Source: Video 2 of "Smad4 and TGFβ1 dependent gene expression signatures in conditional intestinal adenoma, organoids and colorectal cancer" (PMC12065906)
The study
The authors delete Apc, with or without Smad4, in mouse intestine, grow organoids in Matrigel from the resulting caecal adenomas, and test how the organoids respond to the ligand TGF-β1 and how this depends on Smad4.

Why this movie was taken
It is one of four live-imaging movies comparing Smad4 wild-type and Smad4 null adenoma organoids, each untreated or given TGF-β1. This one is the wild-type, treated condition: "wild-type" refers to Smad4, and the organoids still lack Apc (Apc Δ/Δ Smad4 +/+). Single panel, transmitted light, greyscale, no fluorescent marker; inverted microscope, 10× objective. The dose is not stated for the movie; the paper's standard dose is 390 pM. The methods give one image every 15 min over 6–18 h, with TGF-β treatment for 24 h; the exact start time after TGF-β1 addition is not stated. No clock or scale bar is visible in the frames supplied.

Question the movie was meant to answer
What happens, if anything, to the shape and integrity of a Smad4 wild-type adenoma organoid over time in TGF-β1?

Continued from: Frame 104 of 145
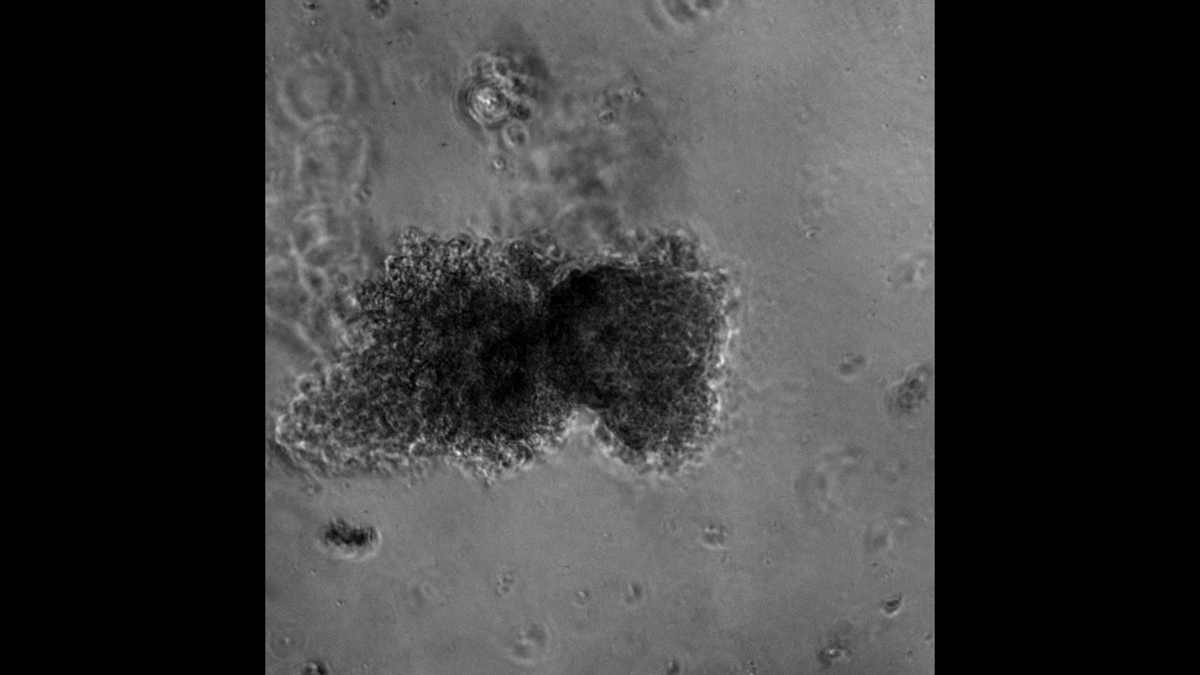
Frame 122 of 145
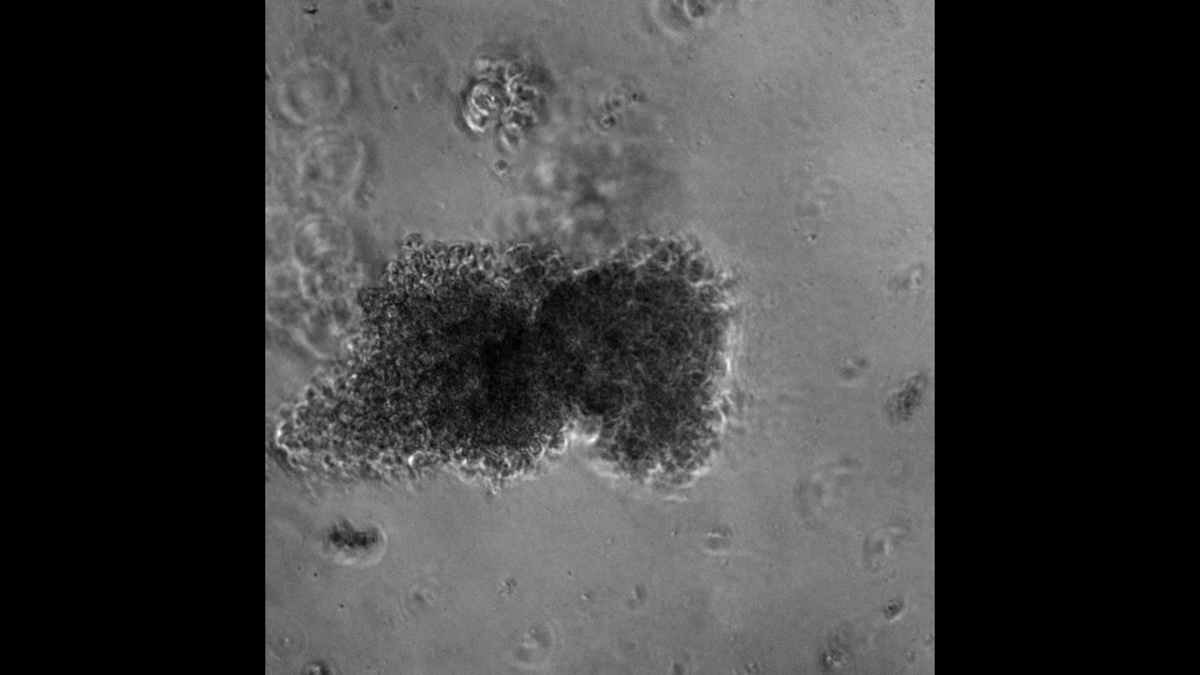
The organoid's breakdown is now mostly internal: the remaining core loses more of its coherent edges while the whole remnant keeps nearly the same outline. The smooth margin on the far side of the notch, still traceable at frame 107, breaks into granular, cell-sized bodies by about frame 113. Smooth contour survives at the shoulder beside the breach and on a rounded knob above the notch. The shoulder's darkest patch fades, probably because that part is thinning or loosening too.

The first mass has essentially stopped spreading, with its far tip fixed, so the push that expelled it is probably spent and the surrounding gel holds the cells where they lie. Continued change without expansion points to cells separating in place through lost adhesion, death or both, rather than new extrusion or growth. The bodies stay round, and none visibly moves into the matrix.

The small neighbouring cluster also loosens into more distinct round bodies, mainly from frame 116. A slight focus shift may exaggerate this, but it again fits a shared cause, TGF-β1 or culture stress.

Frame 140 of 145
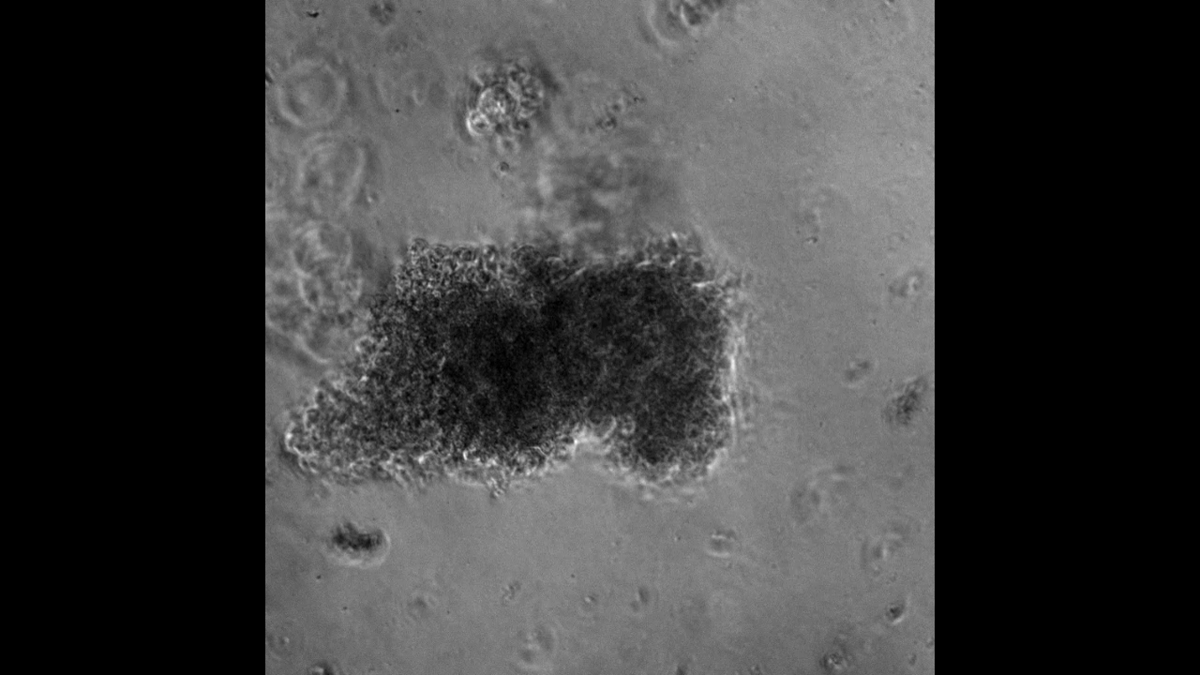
The organoid loses its last recognisable stretch of epithelial edge. The smooth shoulder beside the breach is still a clean arc around frame 125, breaks up between about frames 128 and 131, and by frame 140 merges with the expelled mass. The rounded dark knob above the notch goes the same way, and separate round bodies lie along the notch by frame 140. Breakdown has therefore reached the cells that held together longest, probably through continuing loss of adhesion, death or both.

The remnant as a whole hardly changes size. The expelled mass does not advance, and its tip, if anything, draws back slightly beyond the small drift of the field. That fits passive settling or shrinking of dead cells inside the gel, and argues against growth or invasion. The dense centre stays dark, but thickness alone could explain this, so it does not show surviving tissue.

The neighbouring cluster does not spread further, and its separate round bodies remain about as distinct as before, so it too has stopped changing visibly. I see no sign of re-formed epithelium or a new lumen.

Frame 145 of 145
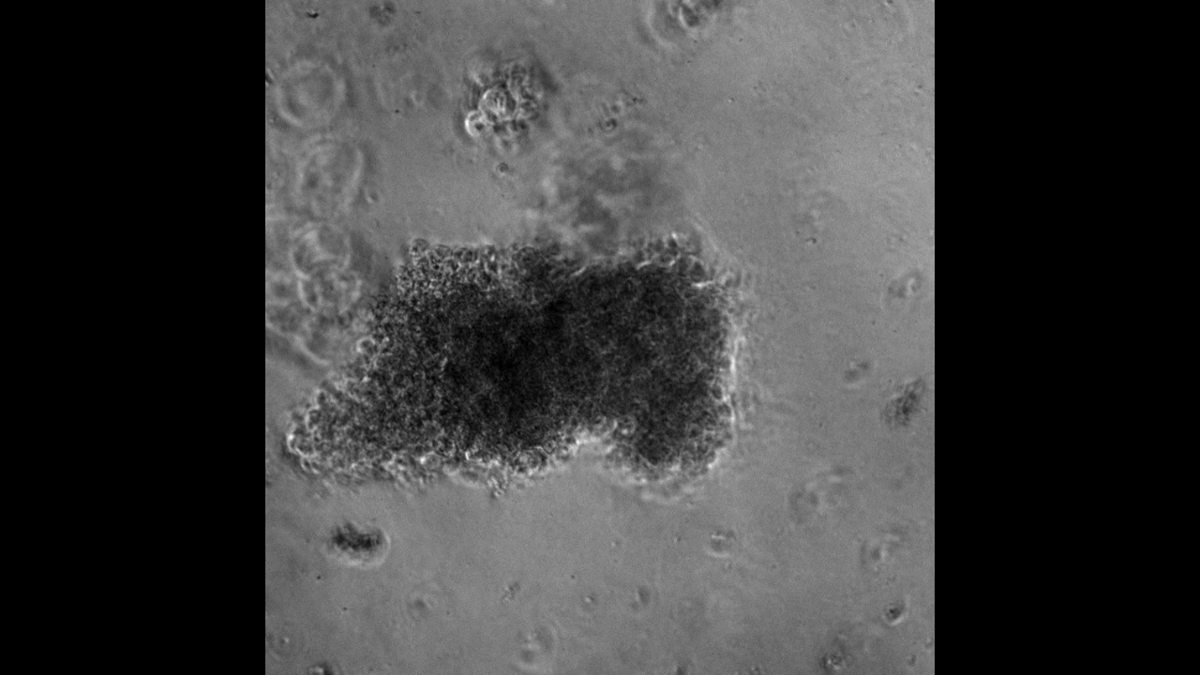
The organoid has reached an end state: a remnant of loose, rounded cells held in the gel, with no further release, spread or recovery that I can resolve. Its outline and notch stay essentially fixed and its tip moves too little to interpret, which fits exhausted pressure and little active movement, though it cannot tell dead cells from arrested ones. The neighbouring cluster does not change either.

Across the movie, this Smad4 wild-type epithelium vented its lumen, compacted, breached and then lost cohesion throughout. The 145 frames hold 73 distinct images, so at one per 15 minutes the whole course spans 18 hours, with the breach near 6 hours. Smad4-dependent killing could explain the later breakdown: elsewhere, TGF-β1 kills wild-type but not Smad4-null intestinal organoids (PMC10427365). Yet in the companion movies untreated and Smad4-null organoids also deflate abruptly and shed cells. Their large cysts keep a coherent body to the end, so what stands out here is the early, complete disintegration, in one large organoid.

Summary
A cystic adenoma organoid keeps its shape through luminal fluid pressure, tight junctions, cell adhesion and support from the Matrigel. Here these failed in sequence. The 145 frames contain 73 distinct images, which at one per 15 minutes span 18 hours. The epithelium began as an intact, distended cyst (frame 1), then deflated abruptly by frames 16, 25 and 32 (about 2, 3 and 4 hours), each time within one imaging interval, probably by venting fluid through brief leaks while the stretched wall recoiled and thickened. It lost its visible lumen by frame 38 and was a dense ball by frame 46, having lost roughly nine-tenths of its starting volume if spherical. Between frames 49 and 50, near 6 hours, one flank breached and a mass of rounded cells erupted. From about frame 71 (near 9 hours) the opposite side also shed cells, and the coherent epithelial edge was lost by about frame 140. The remnant then hardly changed, with no visible recovery. The time since TGF-β1 addition is unknown.

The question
In TGF-β1, this Smad4 wild-type, Apc-deficient organoid lost both shape and integrity: it deflated (frames 14-34), compacted (34-46), breached (49-50) and disintegrated (71-140). The contrast between frames 1, 55 and 145 shows the outcome. The companion movies show what this can and cannot say about TGF-β1. Abrupt deflation and some shedding are not specific: the untreated wild-type cyst deflates in steps from frame 62, two untreated Smad4-null cysts deflate by frames 43 and 82, and the treated Smad4-null cyst loses a third of its diameter by frame 100. These large cysts still have a coherent body at frame 145, whereas this one collapsed earliest and fell apart completely. That fits published work in which TGF-β1 killed wild-type but not Smad4-null intestinal organoids (PMC10427365). But each movie is one field, organoid size and state differ, and small neighbours loosen without TGF-β1 too, so culture stress or light damage may contribute. Attribution needs replicates, a known time of ligand addition and a death marker.

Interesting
First, the barrier appears to fail before the tissue does: the sheet vents repeatedly without visible reinflation while its outline stays continuous. Because cysts vent in all four conditions, TGF-β1 may at most hasten this. Junctional weakening or reduced secretion could precede cell loss. I am confident of the order, less so of the mechanism. Luminal dextran, a ZO-1 reporter and a live caspase reporter would test it, with forskolin to probe secretion.

Second, the eruption is sudden and local, on the flank opposite the thickest wall. A contracting wall may expel shed cells through a weak spot. I am moderately sure; myosin or ROCK inhibition should reduce expulsion if so, and caspase inhibition would show whether death opens the breach.

Third, freed cells stay round without visible protrusions, although TGF-β1 promotes mesenchymal change in many epithelia. They may be dying, or viable but detached. I am fairly sure no overt invasion occurs, but unsure of their fate. Annexin V with a viability dye, E-cadherin and vimentin staining, and replating would distinguish these.

